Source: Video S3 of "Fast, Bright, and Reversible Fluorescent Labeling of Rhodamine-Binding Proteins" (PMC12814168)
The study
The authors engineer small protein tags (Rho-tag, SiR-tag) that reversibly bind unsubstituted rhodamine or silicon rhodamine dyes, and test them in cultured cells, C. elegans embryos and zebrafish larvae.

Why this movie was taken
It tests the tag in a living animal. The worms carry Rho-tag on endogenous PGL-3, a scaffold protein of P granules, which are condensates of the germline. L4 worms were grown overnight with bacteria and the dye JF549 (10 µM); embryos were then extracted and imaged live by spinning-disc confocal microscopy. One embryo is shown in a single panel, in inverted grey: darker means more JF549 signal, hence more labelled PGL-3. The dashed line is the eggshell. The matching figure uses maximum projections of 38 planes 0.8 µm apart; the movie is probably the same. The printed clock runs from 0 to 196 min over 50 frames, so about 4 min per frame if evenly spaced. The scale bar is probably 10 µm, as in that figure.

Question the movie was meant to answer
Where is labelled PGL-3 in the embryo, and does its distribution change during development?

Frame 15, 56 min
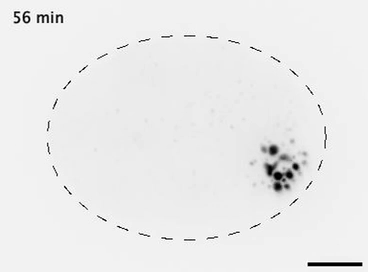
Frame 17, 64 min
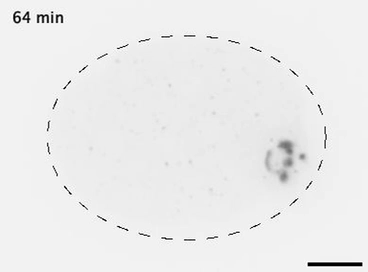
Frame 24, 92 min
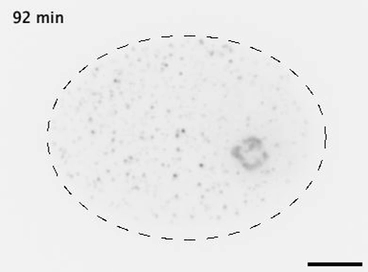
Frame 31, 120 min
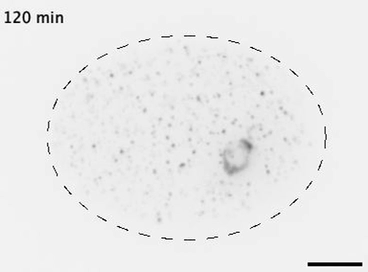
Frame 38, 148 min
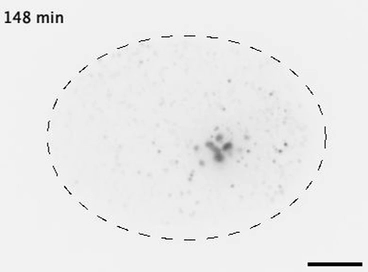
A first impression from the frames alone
PGL-3 switches from droplets to a smooth nuclear coat and back to droplets. Seen: PGL-3 forms discrete round or elongated droplets up to 56 min, a crescent by 64 min, a nearly continuous pale ring around 92-116 min, bead-like lumps again by 140 min, and separate granules with large round droplets around two rings from about 164 min. Inference: this looks like a reversible change in how the condensate wets the probable nuclear envelope, confined mainly to the probable P4 interphase. Perinuclear docking is known, but it does not by itself explain why P4 carries a smooth coat and its daughters carry beads plus droplets. Low PGL-3 concentration, changed surface proteins, cell-cycle state or blur at depth are options.

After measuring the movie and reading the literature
Germ granule protein thins to patchy nuclear shell
In one worm embryo, a germ-granule protein faded from bright drops to a faint, patchy shell around the germ cell's probable nucleus, then brightened again and ended as beads around the nuclei of two daughter cells.

P granules carry germline RNA and proteins; PGL-3 is one of their scaffolds. In early embryos they are loose drops that later sit on the nucleus. The first reader proposed that in the founder cell P4 they spread into a smooth coat and then bead up again.

What could not be tested comes first. There is one movie of one embryo, with no nuclear marker and only projections, so neither wetting nor cause can be tested. The only other P4 embryo in the paper, with another tag and dye, shows beads and no ring: 1 of 2.

The coarse sequence is present in that one cell. Bright drops at 44-56 min give way to lumps with a thin arc at 64-80 min and a faint ring about 5 um across at 92-116 min. Arc plus lumps return at 120-144 min, and two bead-ringed daughters follow division. Puncta elsewhere stay sharp and the background is flat.

'Smooth' is not upheld. In 9 of 9 frames at 84-116 min, brightness around the ring varies with a CV of 0.28-0.41, about ten times that of a simulated even shell; many small unresolved beads give similar values. The first reader's own refuting condition therefore remains open. Such beads would be finer than the daughters' lumps, since blurring those does not make a ring. 'P4 only' is weakened too, because arcs surround a hollow at 44 min. The return to lumps within P4 is visible by eye, but the lump ratio overlaps with the ring stage.

What changes most is quantity. Germline signal falls at least six-fold between 56 and 112 min, then recovers. Ring and lump brightness follow it, also frame to frame. Lumpiness follows it over the whole series (0.62) but not frame to frame (0.30, p=0.21) nor during the rise (0.21, p=0.61). I therefore withdraw my earlier reading that amount sets the shape. Docked PGL-3 at low amount is still the simplest account of a faint patchy ring; its control could be amount, cell cycle or a changed nuclear surface.

The paper prints the ring at 124 min and beads at 196 min without comment. The nearest work, PMC12050070, already places P granules over pore clusters in P4 and its daughters; PMC7900827 has pore association from P3. What remains new is a continuous sequence in one cell.

Next step: unprojected, unsaturated stacks of several P4 cells with PGL-3 and a nucleoporin, at two PGL-3 doses.

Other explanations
1. Genuine wetting change (continuous film, then dewetting). For: arcs look continuous; lumpiness is lower at 84-116 min than at 64-76 min; in the rising phase shape does not follow amount, which leaves room for another control. Against: patchiness about ten times that of a simulated uniform shell in 9 of 9 frames; no contact angle can be measured. About 0.15.

2. Fine structure made of unresolved small granules (overlaps with the best explanation). For: simulated 40-120 beads of 0.4-0.8 um give CV 0.24-0.37. Against: none are resolved, and the observed radial width (about 1.4 um) exceeds the 0.95-1.06 um of those simulations with sharp optics, matching only those with broader optics (1.40-1.56). About 0.45.

3. Blur at depth. For: that radial width against puncta of 0.6 um, and the better match with broader optics. Against: puncta elsewhere stay sharp; blurring the daughters does not make a ring. About 0.2 as a contributor to smoothness, about 0.1 as the main cause.

4. Cell cycle: lumps at 60 and 148-152 min fit divisions, and the ring fits interphase. Against: arc plus lumps at 64-80 and 120-144 min, away from both. Cannot be separated from amount in one cell. About 0.3 as a contributor.

5. Display scaling or laser drift: under 0.05. Exchange or loss of the reversible dye as the source of the fall in signal: about 0.1, untested.

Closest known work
Nearest: PMC12050070 (opened). Nuclear pore clusters are absent in the earliest germline precursors, reappear in P4 and Z2/Z3, and are overlaid by P granules. Same: perinuclear P granules in P4. Left as new: a continuous live sequence, in one cell, of PGL-3 thinning to a patchy ring and brightening again.

PMC7900827 (opened): germ granules associate with nuclear pores from P3; P granules are perinuclear in P4 with SIMR foci beside them. No amount or ring continuity in the passages read.

PMC8331183 (opened): P granules coalesce around the nucleus from the four-cell stage; MIP-1 tethers them; MIP-2 declines from P4. This also agrees that perinuclear arcs before P4 are ordinary.

PMC4296509 (opened): MEG-3/4 fade after Z2/Z3 birth, when P granules are fully perinuclear.

PMC8238508 (opened): perinuclear MEG-3-variant condensates in P4.

Not opened: PMC9905708, PMC12107180, PMC9463143. Strome and Wood 1982 and Pitt et al. 2000 are leads only.

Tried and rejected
Amount as the control of shape: not upheld by frame-to-frame, rising-phase or time-adjusted tests. Participation area: did not separate ring from drops; saturation and nuclear size dominate. Constant film plus surplus in drops: rejected, the 25th percentile itself varies 2.2-fold. Patch persistence: zero-shift correlation 0.03-0.69 over 8 frame pairs, no claim. Ring fits at 48-60 min and in daughters: unstable, rough bounds only. Global defocus and display scaling: not supported. Simulation limits: sphere, random beads and guessed axial blur; no simulated set matched the dim interior (observed 0.19-0.29 of the rim; bead sets average 0.33 or more, uniform shells 0.32-0.80), so it tests evenness only and does not identify the structure.

